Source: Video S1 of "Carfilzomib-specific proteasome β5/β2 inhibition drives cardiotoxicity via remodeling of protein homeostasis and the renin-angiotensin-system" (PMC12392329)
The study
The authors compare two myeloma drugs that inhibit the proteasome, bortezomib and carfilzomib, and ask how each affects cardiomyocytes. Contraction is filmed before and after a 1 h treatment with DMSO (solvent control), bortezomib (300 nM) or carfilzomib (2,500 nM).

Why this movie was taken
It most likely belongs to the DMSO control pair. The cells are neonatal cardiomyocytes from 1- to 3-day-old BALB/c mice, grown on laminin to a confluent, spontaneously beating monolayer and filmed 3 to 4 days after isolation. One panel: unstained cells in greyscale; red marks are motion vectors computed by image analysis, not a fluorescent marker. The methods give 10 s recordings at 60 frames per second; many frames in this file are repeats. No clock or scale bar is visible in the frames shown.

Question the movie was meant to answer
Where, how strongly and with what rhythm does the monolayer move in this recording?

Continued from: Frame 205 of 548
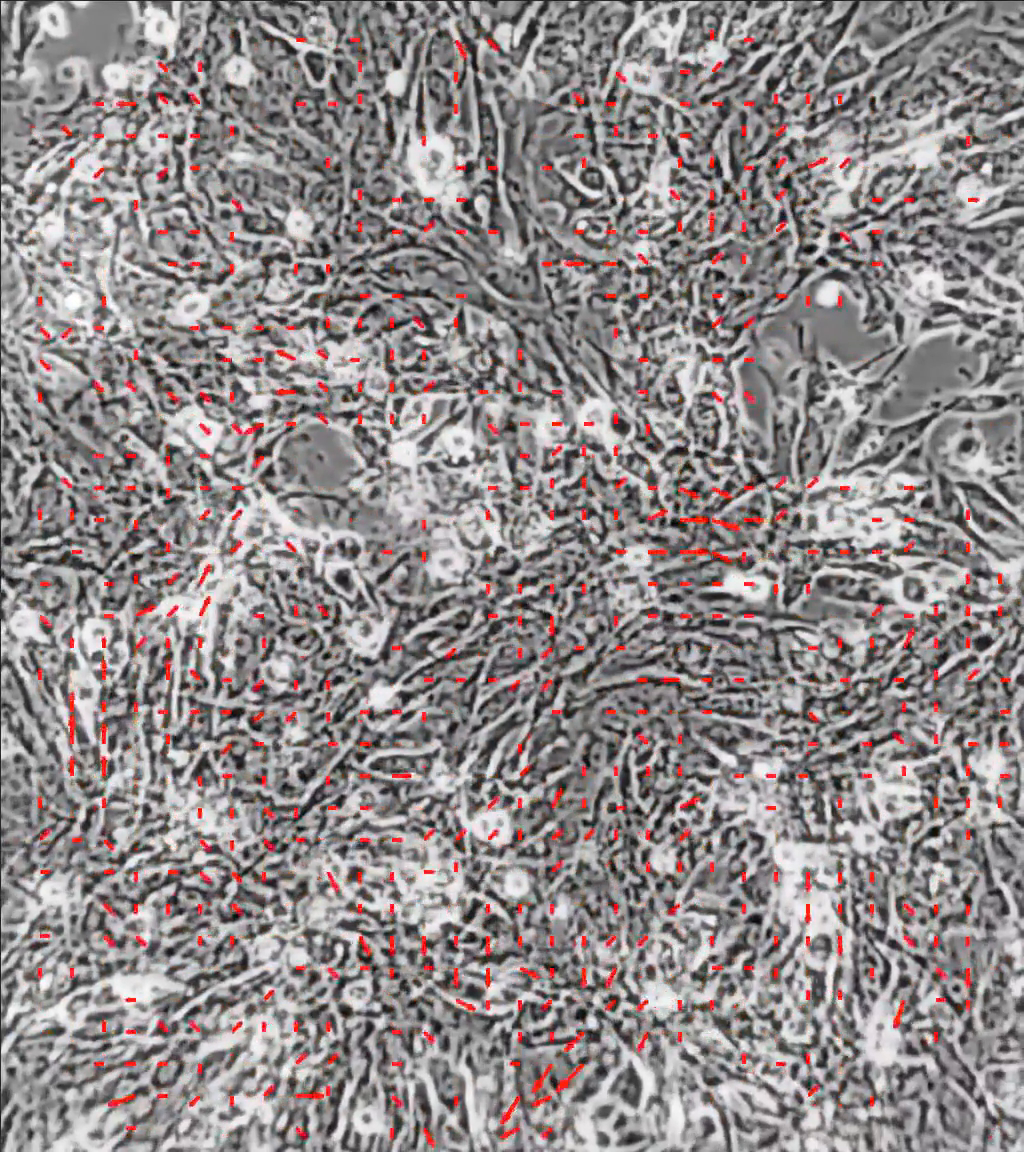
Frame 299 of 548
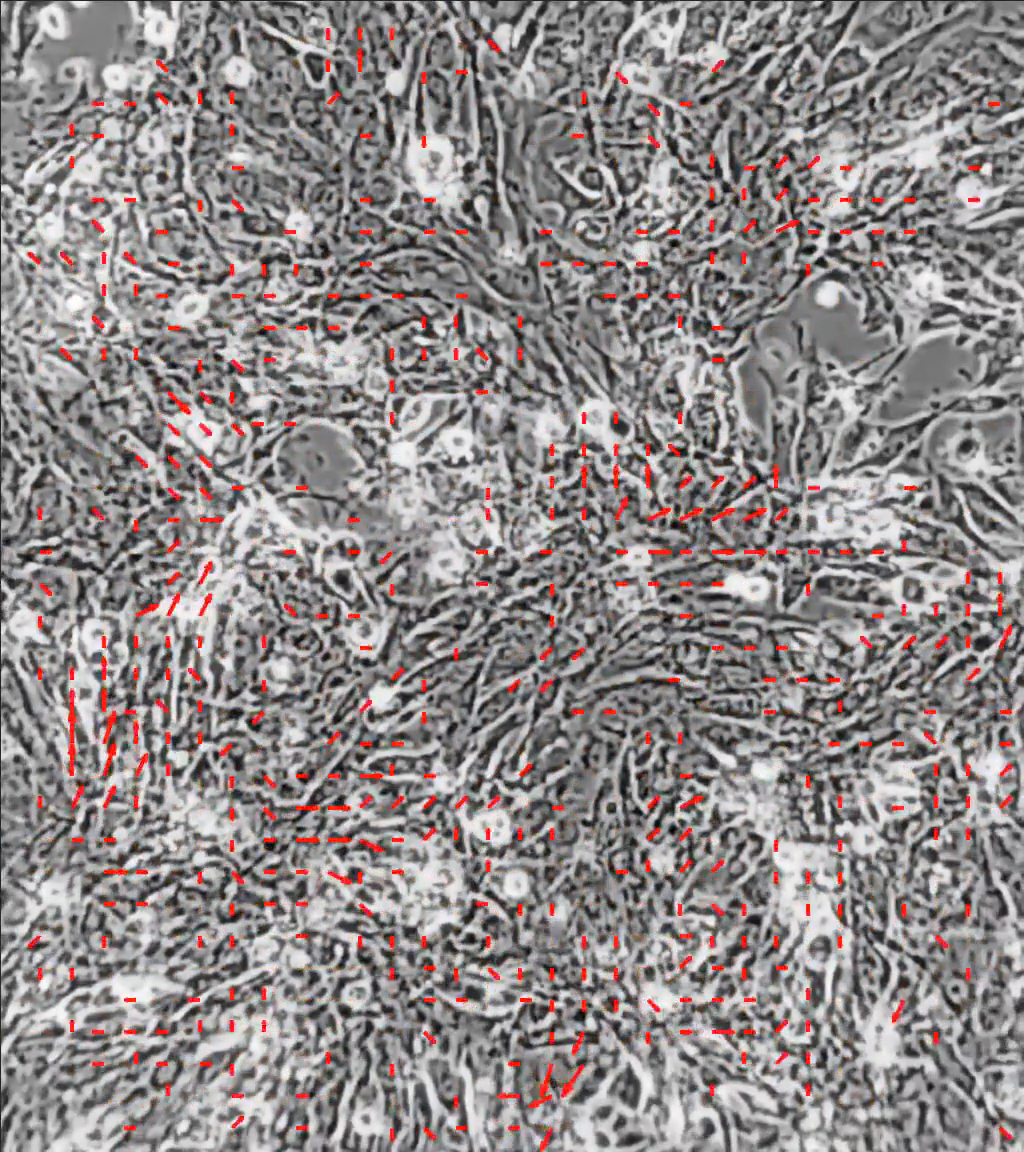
The monolayer still beats as one coupled sheet, with no visible change in its contraction pattern across about five cycles. The cycle leading to this frame again lasts about 18 frames, and cells now relaxing match their movement one cycle earlier: the parallel bundle shifts along its axis, and a neighbouring patch of aligned cells moves sideways.

Within this cycle the cells spend a few frames almost motionless, then nearly the whole sheet moves within about two frames. The oblique edge patch again moves late in relaxation. Cells around a round phase-bright cell in the interior move one way at onset and roughly the opposite way after the lull, extending the evidence for shortening then recoil to another region.

Motion lasts longer after the lull than before it. That fits fast calcium release followed by slower SERCA-driven reuptake and cross-bridge detachment, though calcium itself is not measured. The steady pattern probably reflects stable pacing and attachment.

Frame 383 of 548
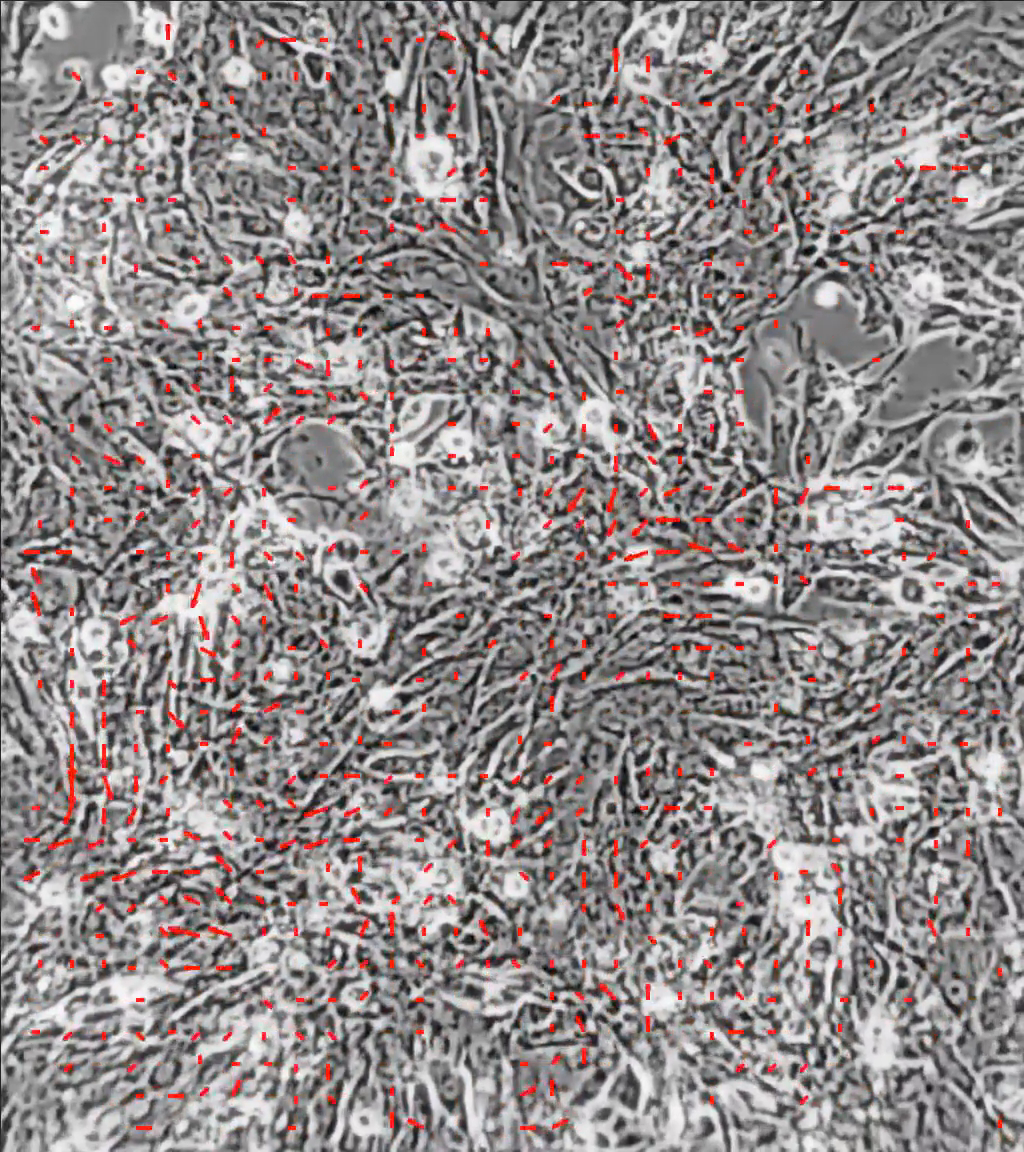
The monolayer has just left rest and is contracting again, five beats on, and its mechanical pattern still looks unchanged. Cells go from no detected motion to sheet-wide movement within two frames. The pattern closely matches the onset one cycle earlier, with the parallel bundle and the band beside the large gap again among the strongest movers. Such a sudden start fits fast action potential spread through gap junctions. In the first moving frame most of the motion again lies in the half of the sheet that holds the parallel bundle, as in earlier beats.

Cells around the interior round cell again move one way at onset and the opposite way after the lull. The parallel bundle also reverses: in each beat it is drawn out along its axis, held there for several frames, and then returns, which supports active shortening followed by recoil. Relaxation again ends with late movement near the oblique edge patch, then a short rest, probably diastole.

Over these beats, pacing and attachment therefore appear stable. The cells' average excursion in each beat varies by only a few percent, although the arrows are rescaled. Excursion is not force, so constant force is likely but not shown.

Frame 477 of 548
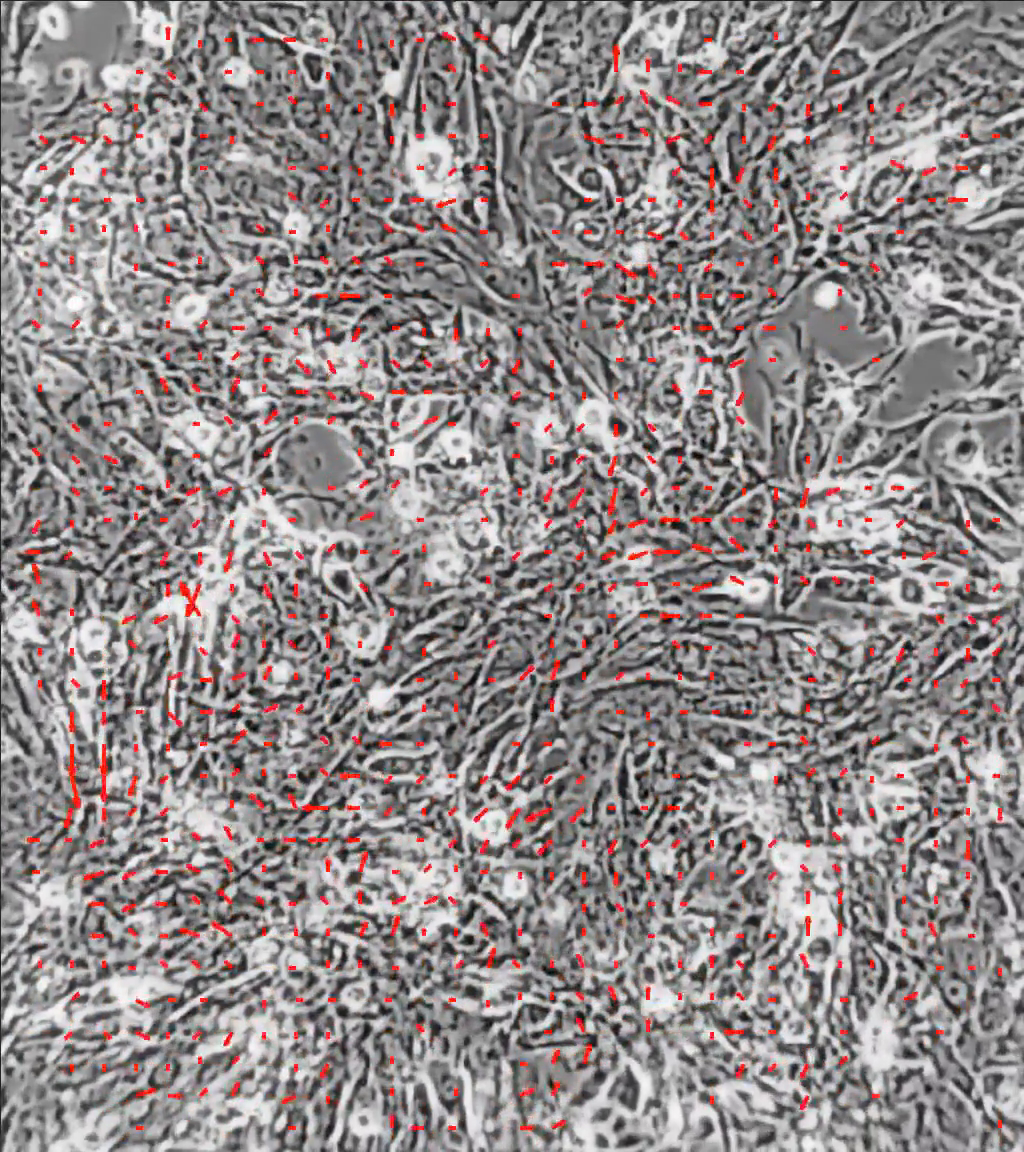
The monolayer is again starting a contraction from rest, and its rhythm and mechanical pattern are essentially unchanged. The sheet goes from a few scattered vectors to nearly sheet-wide movement within about three frames, closely matching the onset 18 to 19 frames earlier. The 94 frames since the last note fit five beats of 18 to 19 frames, so pacing and coupling were probably stable.

The first grouped movements again lie mainly in and near the parallel bundle. Yet late in the preceding relaxation, this bundle and the aligned patch beside it were still moving strongly while much of the opposite side was nearly still. A simple activation delay would tend to make the first cells to contract also finish first. The bundle instead reaches full displacement early, stays there while most of the sheet is already returning, and then recoils, so its cells probably hold tension longer or are held by neighbours. Larger excursion alone does not explain the early start: cells with similar excursions also move about half a frame sooner on this side than on the far side. A pacemaker on this side or beyond it therefore remains possible, but earlier motion is not proof of earlier excitation.

Bundles and gaps keep their arrangement, so cells still recoil without visible detachment.

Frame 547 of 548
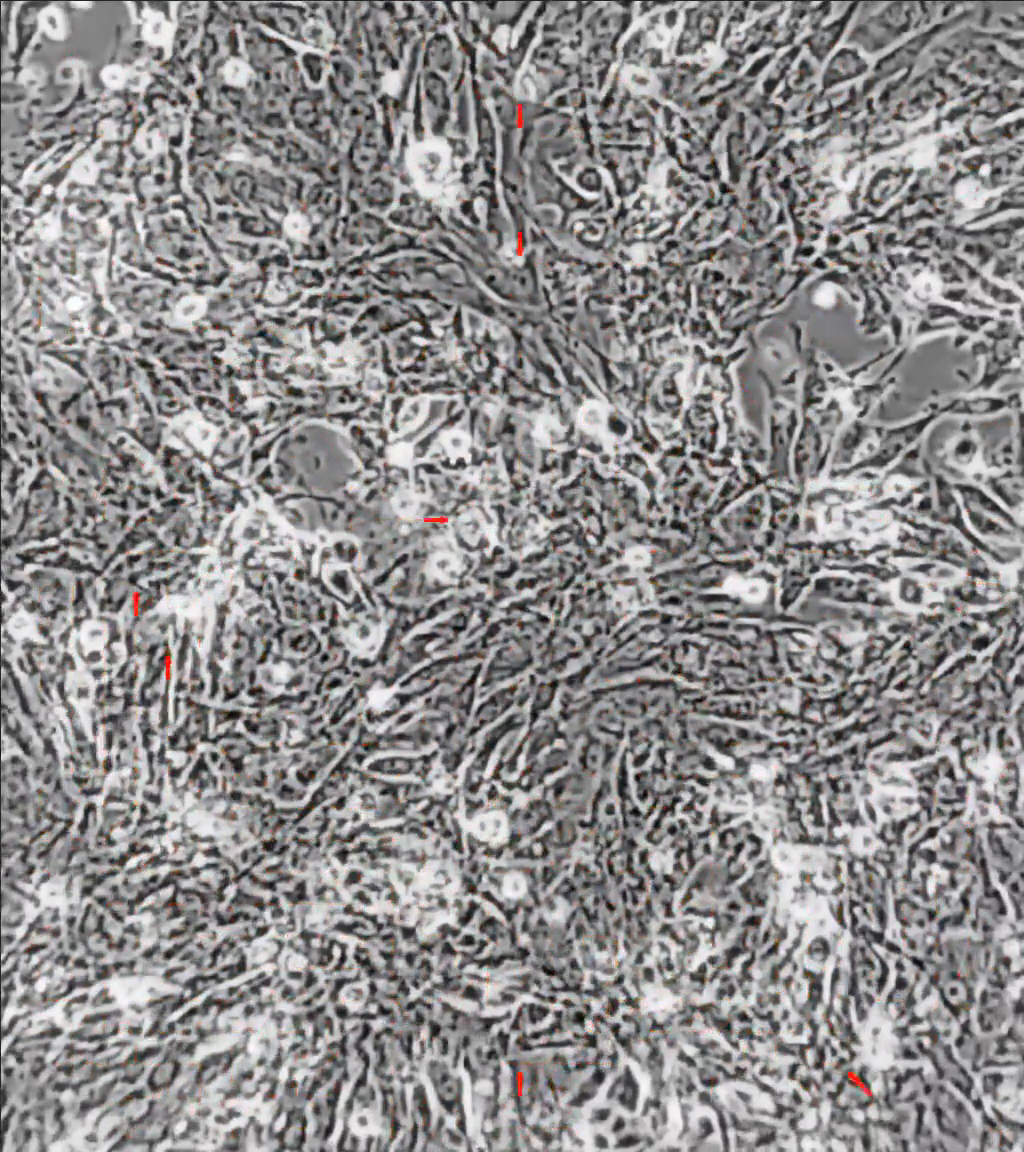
The monolayer has finished another beat and is back at rest, probably in diastole; only seven isolated vectors remain, near the detection floor. Over the 56 frames since the last matching onset, timing fits three more beats of 18 to 19 frames, so the recording ends with the rhythm it began with.

In this last beat, cells reach full displacement about four frames after they start to move, then take eight to nine frames to return, with the round interior cell's neighbours reversing direction. Fast calcium release and slower reuptake would explain that asymmetry. The parallel bundle and its aligned neighbours again move strongly late, and the oblique patch stops last. Cells in that patch first pass about one pixel beyond their rest position in the opposite direction and only then come back. Their own recoil would not normally carry them past rest, so neighbours still under tension probably pull them.

The sheet therefore shows regular, coupled beating, suitable as a baseline. The excursion in this beat matches the first within a few percent, but without a scale bar or force measurement its absolute strength stays unknown.

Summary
This near-confluent sheet of neonatal cardiomyocytes beats as one coupled tissue. From work in similar cultures, pacemaking cells probably set the rhythm, gap junctions spread the action potential, and calcium drives shortening. None of these is measured here.

Each beat starts from near-complete rest, and motion spreads across most of the sheet within about two to three frames. A partial lull follows (frames 15, 107); cells are then at or near their greatest displacement. A longer relaxation ends patch by patch. Cells beside the interior round cell and in the parallel bundle move one way, then reverse, which supports shortening followed by recoil.

The recording holds 29 evenly spaced beats, 18.6 frames apart, with intervals varying by under 1%. If the file plays at 60 frames per second, it lasts about 9 s and a beat about 0.31 s; no moving frame repeats the one before. The whole field, gaps included, slides slowly by about five pixels over the recording, which is probably stage drift. Against that drift, cells return to nearly the same place after each beat. The sheet is at rest at frame 547.

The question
The movie answers this largely: rhythm and location clearly, strength only in relative terms. The rhythm is regular, with no missed or extra beat. The rate is about 3.2 beats per second if the file plays in real time.

Nearly the whole sheet moves at onset (frame 383) and almost none at rest (frames 9, 547). The parallel bundle and the band beside the large gap are repeatedly among the strongest movers, with local excursions of about three to four pixels against a field mean of 1.3; the oblique patch at the field edge stops last.

Arrow length seems rescaled in each frame, so it cannot give strength. Cell displacement followed in the images can: its peak varies by only a few percent from beat to beat, and its spatial pattern is almost the same each time. There is no scale bar, and displacement is not force. One recording cannot show a DMSO effect. Another file of the set, a different field, beats every 15.8 frames, but its condition is not labelled.

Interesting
1. The oblique patch relaxes last, beat after beat. Its cells pass about one pixel beyond rest in the opposite direction before returning. Own recoil would hardly do that, so neighbours holding tension probably tug them; late local contraction is an alternative. I am confident of the movement, moderately of the cause. Calcium imaging with motion tracking would test late contraction; local cutting would test tugging.

2. The parallel bundle moves early and returns late, holding full displacement for about six frames. Cells on its side start about half a frame before the far side, even when excursions of equal size are compared. A nearby pacemaker would fit, but in human stem-cell-derived sheets contraction began at several sites although excitation travelled one way (PMC7511828). In murine cultures activity arose at the edge and its origin switched often (PMC9541716); here the order stays the same throughout. Confidence in the order is good, in its cause low. Voltage mapping would locate the origin, and pacing from the opposite side would show whether the bundle still leads.

3. Relaxation lasts longer than shortening: averaged over the beats, sheet displacement takes about 2.4 frames to rise from 10 to 90% and about 6 to fall back. Calcium reuptake or cross-bridge detachment may limit the return, or late patches pulling on the sheet may prolong it. I am sure of the asymmetry, less of its cause. Faster filming with calcium imaging, with and without partial SERCA inhibition, would test this.

